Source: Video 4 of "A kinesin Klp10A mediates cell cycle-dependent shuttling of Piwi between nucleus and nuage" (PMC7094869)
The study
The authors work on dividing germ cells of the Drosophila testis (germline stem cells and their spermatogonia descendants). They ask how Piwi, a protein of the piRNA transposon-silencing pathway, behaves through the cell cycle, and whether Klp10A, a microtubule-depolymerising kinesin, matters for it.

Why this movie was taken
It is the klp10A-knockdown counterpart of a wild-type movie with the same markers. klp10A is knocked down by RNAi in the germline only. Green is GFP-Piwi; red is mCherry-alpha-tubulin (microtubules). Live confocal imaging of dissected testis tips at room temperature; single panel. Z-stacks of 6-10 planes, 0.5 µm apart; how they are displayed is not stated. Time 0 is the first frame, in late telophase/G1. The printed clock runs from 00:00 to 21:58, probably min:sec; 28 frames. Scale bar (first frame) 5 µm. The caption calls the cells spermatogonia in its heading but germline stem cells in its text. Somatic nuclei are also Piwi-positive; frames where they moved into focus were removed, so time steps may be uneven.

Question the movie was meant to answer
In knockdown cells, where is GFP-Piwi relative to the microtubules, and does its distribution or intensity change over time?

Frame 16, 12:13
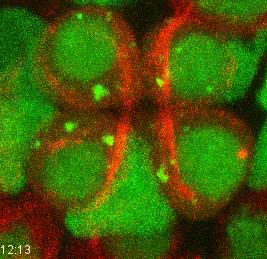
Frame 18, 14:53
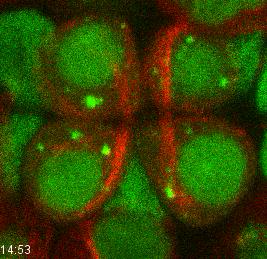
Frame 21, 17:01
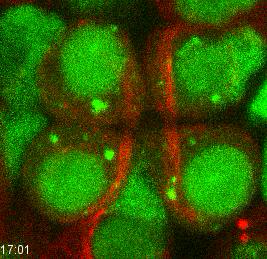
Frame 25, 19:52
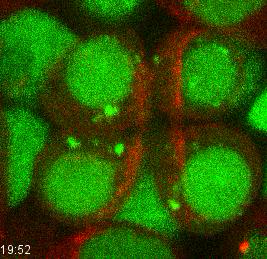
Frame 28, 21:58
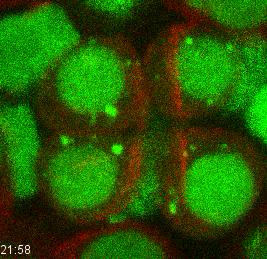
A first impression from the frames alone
Perinuclear Piwi foci circle one nucleus in the same sense, suggesting the nucleus itself turns about a tilted axis. Seen: a bright focus at the somatic-side lower edge of the nucleus (14:53) passes the sister-facing edge (17:01-17:44), reaches the bundle side (19:10), crosses the nuclear face as a fainter spot (19:52-20:34) and nears the distal edge (21:16-21:58). By eye this is about half a turn or more, mostly after 17:44. The far-side focus creeps in the same rotational sense over a smaller angle, and a faint third focus at the sister-facing edge (19:10-21:16) also seems to follow. Note 9 dropped rotation because the speeds differ, but rotation about an axis tilted to the image plane would give unequal apparent speeds, slowest for a focus near the pole of the axis. Known: microtubules and dynein rotate nuclei in early Drosophila female germline cysts. Inference: a similar motion may begin soon after mitosis in male germ cells, with long-lived microtubules or loss of Klp10A affecting it. Independent gliding of each focus on the envelope remains possible.

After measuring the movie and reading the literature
One Piwi granule appears to circle a nucleus
In one of four fly testis germ cells lacking Klp10A, a bright Piwi granule appears to travel more than halfway round the nucleus in about seven minutes while two others move less, which a nucleus turning as one body over the whole period cannot explain if the granules were followed correctly.

What cannot be tested comes first: the file has no z-stacks and no marker of the nucleus's own orientation, and the finding concerns one of four nuclei and three granules.

After mitosis, Piwi in these knockdown cells stays partly in granules (nuage) near the nucleus. The first reader saw granules circling the upper-right nucleus and suggested that the nucleus turns about a tilted axis.

Movement is there. Relative to a nuclear outline refitted in each frame, the brightest granule goes clockwise from lower right, under the nucleus, up the left side to the top, about 213° in seven minutes. The far-side granule moves about 74° the same way. A third, clear only in the last four frames, has no net movement, so that part is not confirmed. The step from 20:34 to 21:16 is the longest; if it joins two different granules, only about 155° of the path is secure.

A nucleus turning as one body must keep the 3D angles between its granules, whatever the tilt. Over frames 22-28 the first pair misfits by 83, against at most 11 in 20 simulated rotations; the first and third misfit by 87 against at most 7; the second and third, independent of the doubtful link, by 26 against at most 11, though the frame 28 outline is imperfect. Whole-period rotation is therefore not supported if identities hold.

The same test also weakens my case. Before frame 27 rejection is borderline: 1 of 20 simulations is as bad for frames 22-26, and frames 18-26 are only narrowly outside. The opposite movements in frames 14-18 fit a tilted rotation well, so they are no evidence. Brief rotation remains possible. Nuclear texture was uninformative.

Granules moving separately over the nuclear surface is my best reading, about 0.6, and is inferred. One wild-type rim granule creeps about 55° in 18 minutes, much slower. No half turn appears in the other three nuclei or was seen in the three other movies, two of which are sampled too coarsely. Motors and any effect of Klp10A are untested.

The paper uses this very cell in Fig 5D, but only to 9:40, for a granule sliding along and leaving the microtubule bundle. Figs 4, 6, S10-S12 and the reviewer response do not show circling or turning. Nuclear rotation in Drosophila germline is already known (review PMC9140367). What is left as new is one granule's path round one nucleus: a modest case, of low interest without z-stacks and a nuclear landmark.

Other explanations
1. Rotation for part of the time (about 17:44-20:34), with the frame 27-28 spot a different focus: about 0.2. For: A and B go the same way; frames 19-24 fit a free rigid model to 1.2 px (24 data, 21 parameters, weak); frames 22-26 are only borderline rejected. Against: C stays at 288-281° while A moves 36° (frames 25-26; 1 of 20 simulations as bad); frames 18-26 narrowly rejected.

2. Handover among several foci, with z drift, imitating one long path: about 0.15. For: unknown plane, A faint in frames 25-26, large step to frame 27, brightness change at frame 18. Against: stepwise progress of one bright spot from frame 21 to 26.

3. Cell turning or tissue drift: about 0.05. The nuclear centre removes drift; the microtubule bundle stays on the left; no half turn in the other 3 nuclei, though the upper-left cluster shifts about 34°.

Cause by Klp10A loss: untestable with one cell and no matched wild-type speed; it is a question, not a rival.

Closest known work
Nearest opened: PMC7094869 (source; passages and figures). Same cell, and a granule sliding on a microtubule bundle (Fig 5D). Different: no movement around the nucleus. Left as new: only the later perinuclear path of one focus.

PMC9140367 (review, passages opened): cites Christophorou et al. 2015 for Drosophila nuclear rotations through Klaroid and Klarsicht and microtubules, starting before the last premeiotic mitosis. Same: turning nuclei in germline. Different: centromere-linked rotation; here whole-period rotation is not supported. The primary paper was not found or read.

PMC3868570 (passages opened): premeiotic pairing in female cysts, no rotation passage. PMC7612008 (opened): no 'rotat' match. PMC3002268 (passages opened): Drosophila nuage as cytoplasmic particles and perinuclear clusters; no gliding found.

Abstract only: PMC4263375 (mouse spermatocytes, telomere movement and nuclear rotation); PMC9002060 (Kotsubu, male nuage). Movement of the mammalian chromatoid body around nuclei is recalled, not verified (searches 20, 38).

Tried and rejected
Rigid fits: frames 18-28 leave 5.4 px (constant axis) or 3.6 px (free) rms; short windows fit but are nearly saturated. The first constant-angle test (8 simulations, maximum 9.9; frames 18-28 misfit 127, 18-26 31, 19-24 20) was inflated by bad outlines in frames 19 and 21; a check replaces it. Opposite senses in frames 14-18 as evidence against rotation: withdrawn. Nuclear texture correlation: 0.21-0.51 at scattered shifts, control too easy, uninformative; its best shift was clockwise -39 in two steps (22-23, 25-26) and otherwise scattered. Outlines of the other nuclei jitter by several pixels; used only for absence of a half turn. A check gave no output and was rerun as 16-17.

